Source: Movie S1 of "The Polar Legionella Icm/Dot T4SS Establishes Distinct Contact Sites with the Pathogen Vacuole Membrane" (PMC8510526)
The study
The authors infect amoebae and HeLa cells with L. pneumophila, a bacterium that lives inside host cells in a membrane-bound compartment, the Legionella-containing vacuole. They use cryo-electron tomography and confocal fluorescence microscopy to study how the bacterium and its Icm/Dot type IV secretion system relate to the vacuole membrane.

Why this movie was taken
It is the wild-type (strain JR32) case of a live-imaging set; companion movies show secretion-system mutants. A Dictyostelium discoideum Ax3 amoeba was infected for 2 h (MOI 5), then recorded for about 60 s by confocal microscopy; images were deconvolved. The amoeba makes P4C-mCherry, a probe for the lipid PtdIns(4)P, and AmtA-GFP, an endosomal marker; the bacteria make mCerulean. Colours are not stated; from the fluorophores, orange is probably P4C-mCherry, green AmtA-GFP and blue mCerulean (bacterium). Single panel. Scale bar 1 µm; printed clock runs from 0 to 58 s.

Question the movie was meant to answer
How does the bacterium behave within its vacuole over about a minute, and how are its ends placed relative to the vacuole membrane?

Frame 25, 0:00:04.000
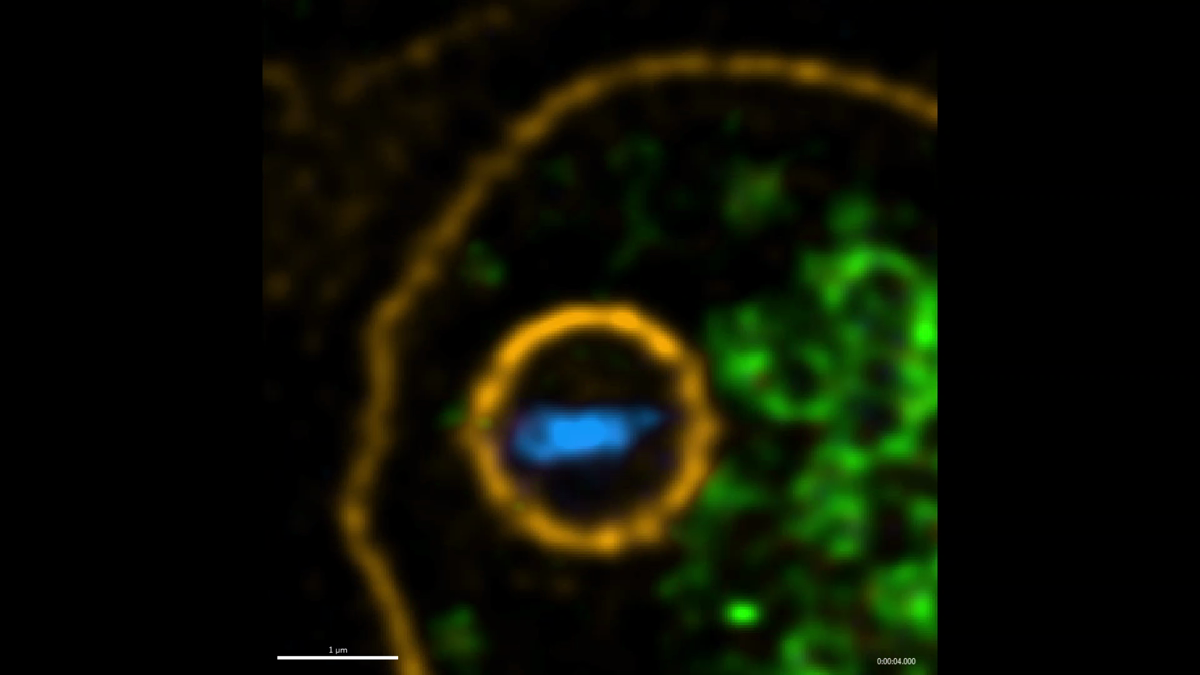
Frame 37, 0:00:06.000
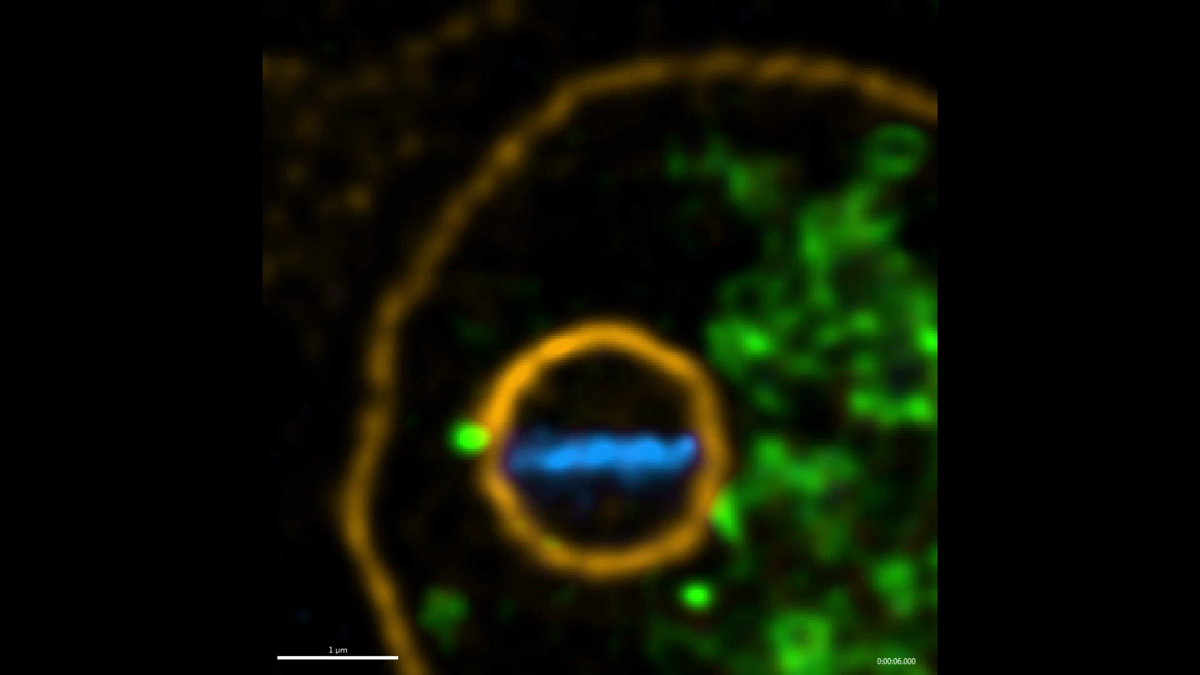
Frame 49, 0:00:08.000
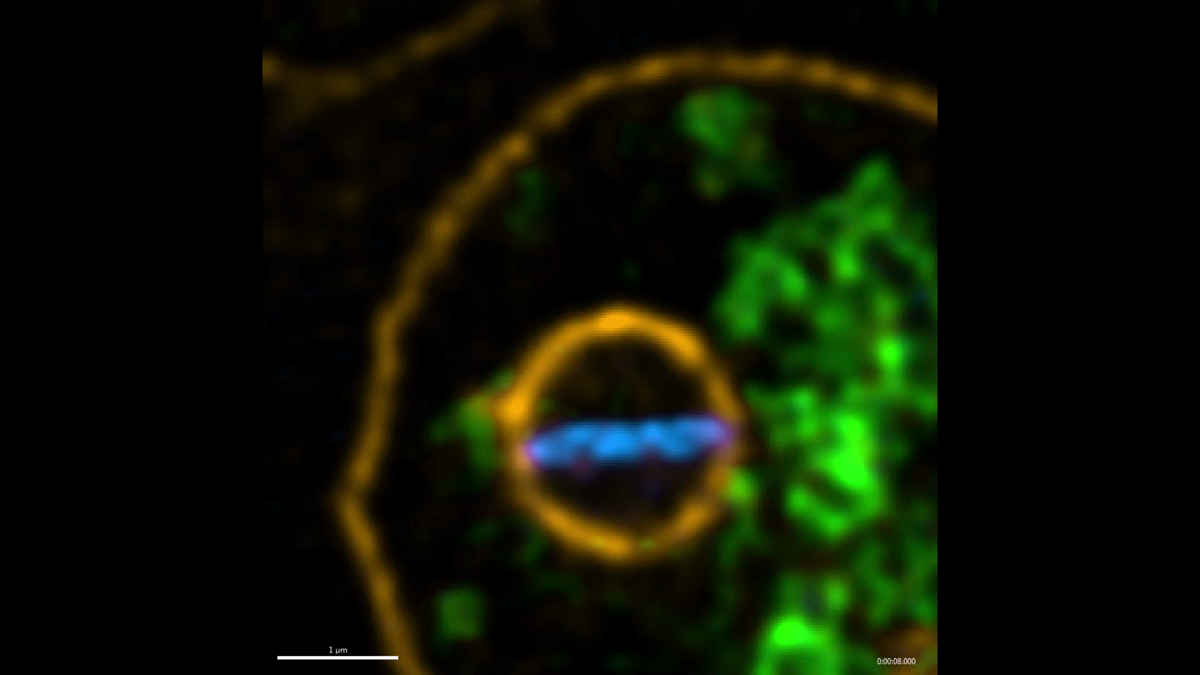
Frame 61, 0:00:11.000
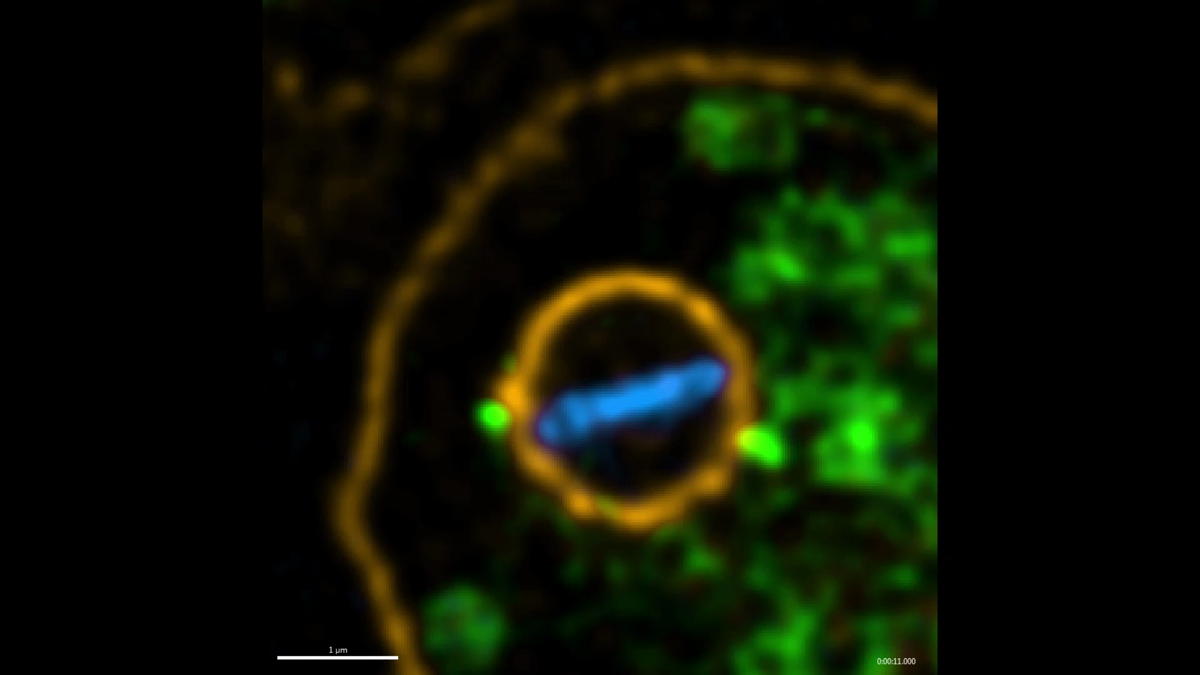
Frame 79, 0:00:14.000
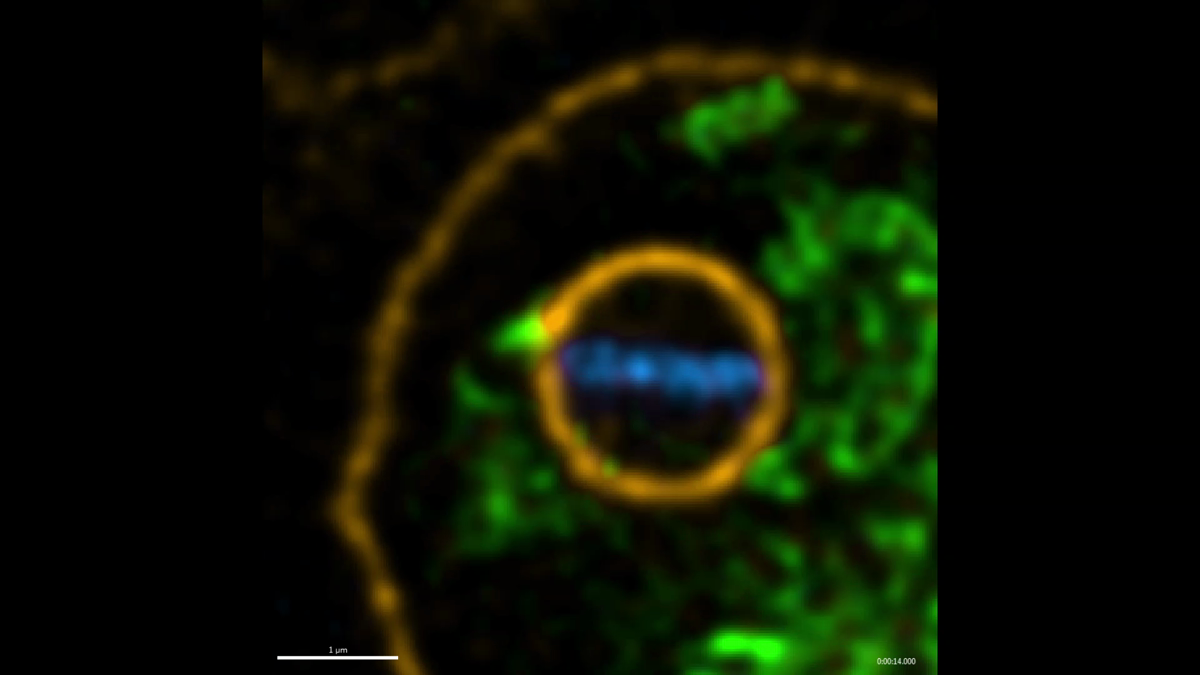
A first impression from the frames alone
The bacterium and membrane landmarks keep the same handed arrangement before and after the out-of-plane episode. Seen: from about 3 to 24 s the P4C-rich swelling lies roughly 20-27 degrees round the ring from the pole first facing the plasma membrane. It is always on the same rotational side. An AmtA-positive endosome lies on the same rotational side of the other pole, at a looser offset of roughly 20-60 degrees. The rod then swings, tilts and loses these landmarks. From 47 to 56 s, following the axis continuously, the swelling is again about 24-27 degrees from what should be the same pole, and an AmtA endosome is again beside the other. At 39 and 45 s AmtA also appears outside the first pole. Angles are by-eye estimates from the sheets. Inference: the notes treat the later swelling only as similar. The repeated offset and handedness suggest one persistent structure fixed relative to one pole for nearly a minute. A half-turn tumble about an axis in the image plane would swap the pole or reverse the handedness. A merely wedged rod could slide or spin relative to membrane patches, so this favours a positional link. An Icm/Dot-dependent polar docking domain is a guess.

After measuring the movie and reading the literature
Vacuole bump follows one end of the bacterium
In one infected amoeba, a lipid-rich bump on the vacuole holding a Legionella bacterium lay about 20 degrees to the same side of one bacterial end and turned with it, both before and after the bacterium tilted out of view, but it was missing or misplaced in between and may have formed anew.

A Legionella rod lies across a round, PtdIns(4)P-rich vacuole in one Dictyostelium cell. Beside the pole first facing the plasma membrane (pole A) the vacuole has a P4C-rich swelling, early on capped by an AmtA body; another AmtA body sits near pole B. The first reader proposed one handed arrangement that survives an out-of-plane episode.

What could not be tested comes first. There is one wild-type vacuole. The mutant movies gave at most one usable step each, and whether the vacuole membrane itself turns was undecided from ring texture. Cause and Icm/Dot dependence are untested.

The core observation holds. The movie has 54 distinct images. A strong outward P4C peak exists in 27, and in 24 of these it lies 14-26 degrees to the same side of pole A: -19.3 ± 2.9 early (14 images) and -20.1 ± 3.2 late (10 images), although it moved about 34 degrees in the lab frame. Its steps follow the rod's (r = 0.92, 20 steps). AmtA at pole A is tight early (-10.2 ± 1.5 degrees, 12 of 24 images), but thin later (4 of 18).

Several measurements go against the reader's stronger reading. The swelling fades before the tilt and cannot be scored while pole A is out of plane. When pole A returns at k35-42, excess P4C is on the wrong side as often as the right (2/8 each), the strongest being wrong-sided at k36; it then grows at the old offset over k43-48. So one persistent structure is not shown. The pole B body keeps its side but drifts from about -5 to -50 degrees, though its steps partly follow the rod (r = 0.81, slope 0.60). Pole identity is weakest at k38-41.

The likeliest biology is that pole A and the membrane beside it turn together. A tether would do this; so would a rod jammed in a vacuole scarcely longer than itself. The data argue against free sliding at pole A, not against a wedge turning with its vacuole, so the reader's preference for a positional link is only partly supported.

The paper measures how long poles touch the membrane; its Fig. 3A shows the swelling at 15 and 60 s without comment. Weber 2018 describes P4C vesicle capture, with no fixed position at 15 min. I found no report of pole-locked landmarks, in a limited search. The decisive test is fast 3D imaging with one pole marked, over many wild-type and size-matched mutant vacuoles.

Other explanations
1. Rod wedged in a vacuole that turns as a whole (about 40%; a version of the best explanation without a tether). For: the in-plane rod, 1.5-1.76 µm, nearly spans the 1.9 µm vacuole, and the pole B landmark also steps with the rod (r = 0.81, slope 0.60). Against: that landmark drifts about 45 deg against the rod, though it is an outside endosome that may slide. Ring texture did not decide: mean correlation 0.32 aligned to the pole, 0.29-0.31 in the lab frame; tracked r = 0.17, p = 0.50.
2. A new swelling or captured vesicle after the swing (about 40%; compatible with 1). For: no strong peak at k37-42, growth over k43-48; P4C vesicles join these vacuoles dynamically (PMC6299486). Against: offset within 1 deg, same pole and side. By chance a match within ±5 deg is about 3% for that one place, about 11% if either pole and either side would have counted, and it was noticed after the fact.
3. Host-fixed placement (about 10%). Against: 34 deg lab shift and no step correlation with plasma-membrane direction (r = -0.14). The plasma-membrane direction estimate is noisy (jumps of 40-60 deg in the late epoch), so this rejection rests mainly on the lab shift and the rod coupling.
4. Pole swap or roll during the tilt (about 15%). k38-41 is ambiguous; the wrong-side peak at k35-36 would fit a roll about the rod axis and back.
5. Artefact (under 5%). Duplicates removed; the orange peak is outside the ring and about 20 deg from the blue pole, so colour bleed is unlikely; the axis measure does not use the ring centre. Deconvolution may bead the ring but would not make a peak follow the rod.

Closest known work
PMC8510526 (source; passages opened): the same vacuole; pole tethering and T4SS membrane indentations. Differs: no membrane landmark tracked relative to a pole, no P4C swelling described.
PMC6299486 (Weber 2018; opened), nearest other work: same host and probe; P4C vesicles are captured and stagnate on the vacuole, PtdIns(3)P vesicles interact without fusing; at 15 min P4C vesicles 'did not assume any fixed position'. Differs: no position relative to the bacterial pole.
PMC9512794 (passages opened): reads phagosome rotation from an enclosed particle in macrophages; bead cargo, not a rod in a spacious vacuole.
PMC3777869 and PMC10117887 (search openings only): vacuole motility through LegG1; review of vacuole contact sites.
Left as new: in one vacuole, a P4C swelling keeping offset and side relative to one pole and co-rotating with it.

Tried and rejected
Ring-bead texture as an independent measure of vacuole rotation: undecided. Plasma-membrane-facing placement: not supported, but measured with a noisy direction. Vacuole translation driving rotation: early axis steps against x, r = -0.42, p = 0.046, uncorrected; against y, r = -0.19, p = 0.38; left open as a weak hint. Mutant landmark test: usable images icmK 10 green and 3 orange, icmT 1 green and 5 orange of 54, at most 1 step each; the icmK green offsets are scattered (R = 0.45). That script was not run on the wild-type movie as a positive control, so it is no evidence of absence. Full early pool (-13.4 ± 26.7) includes the k21 peak; the tighter figure excludes it.

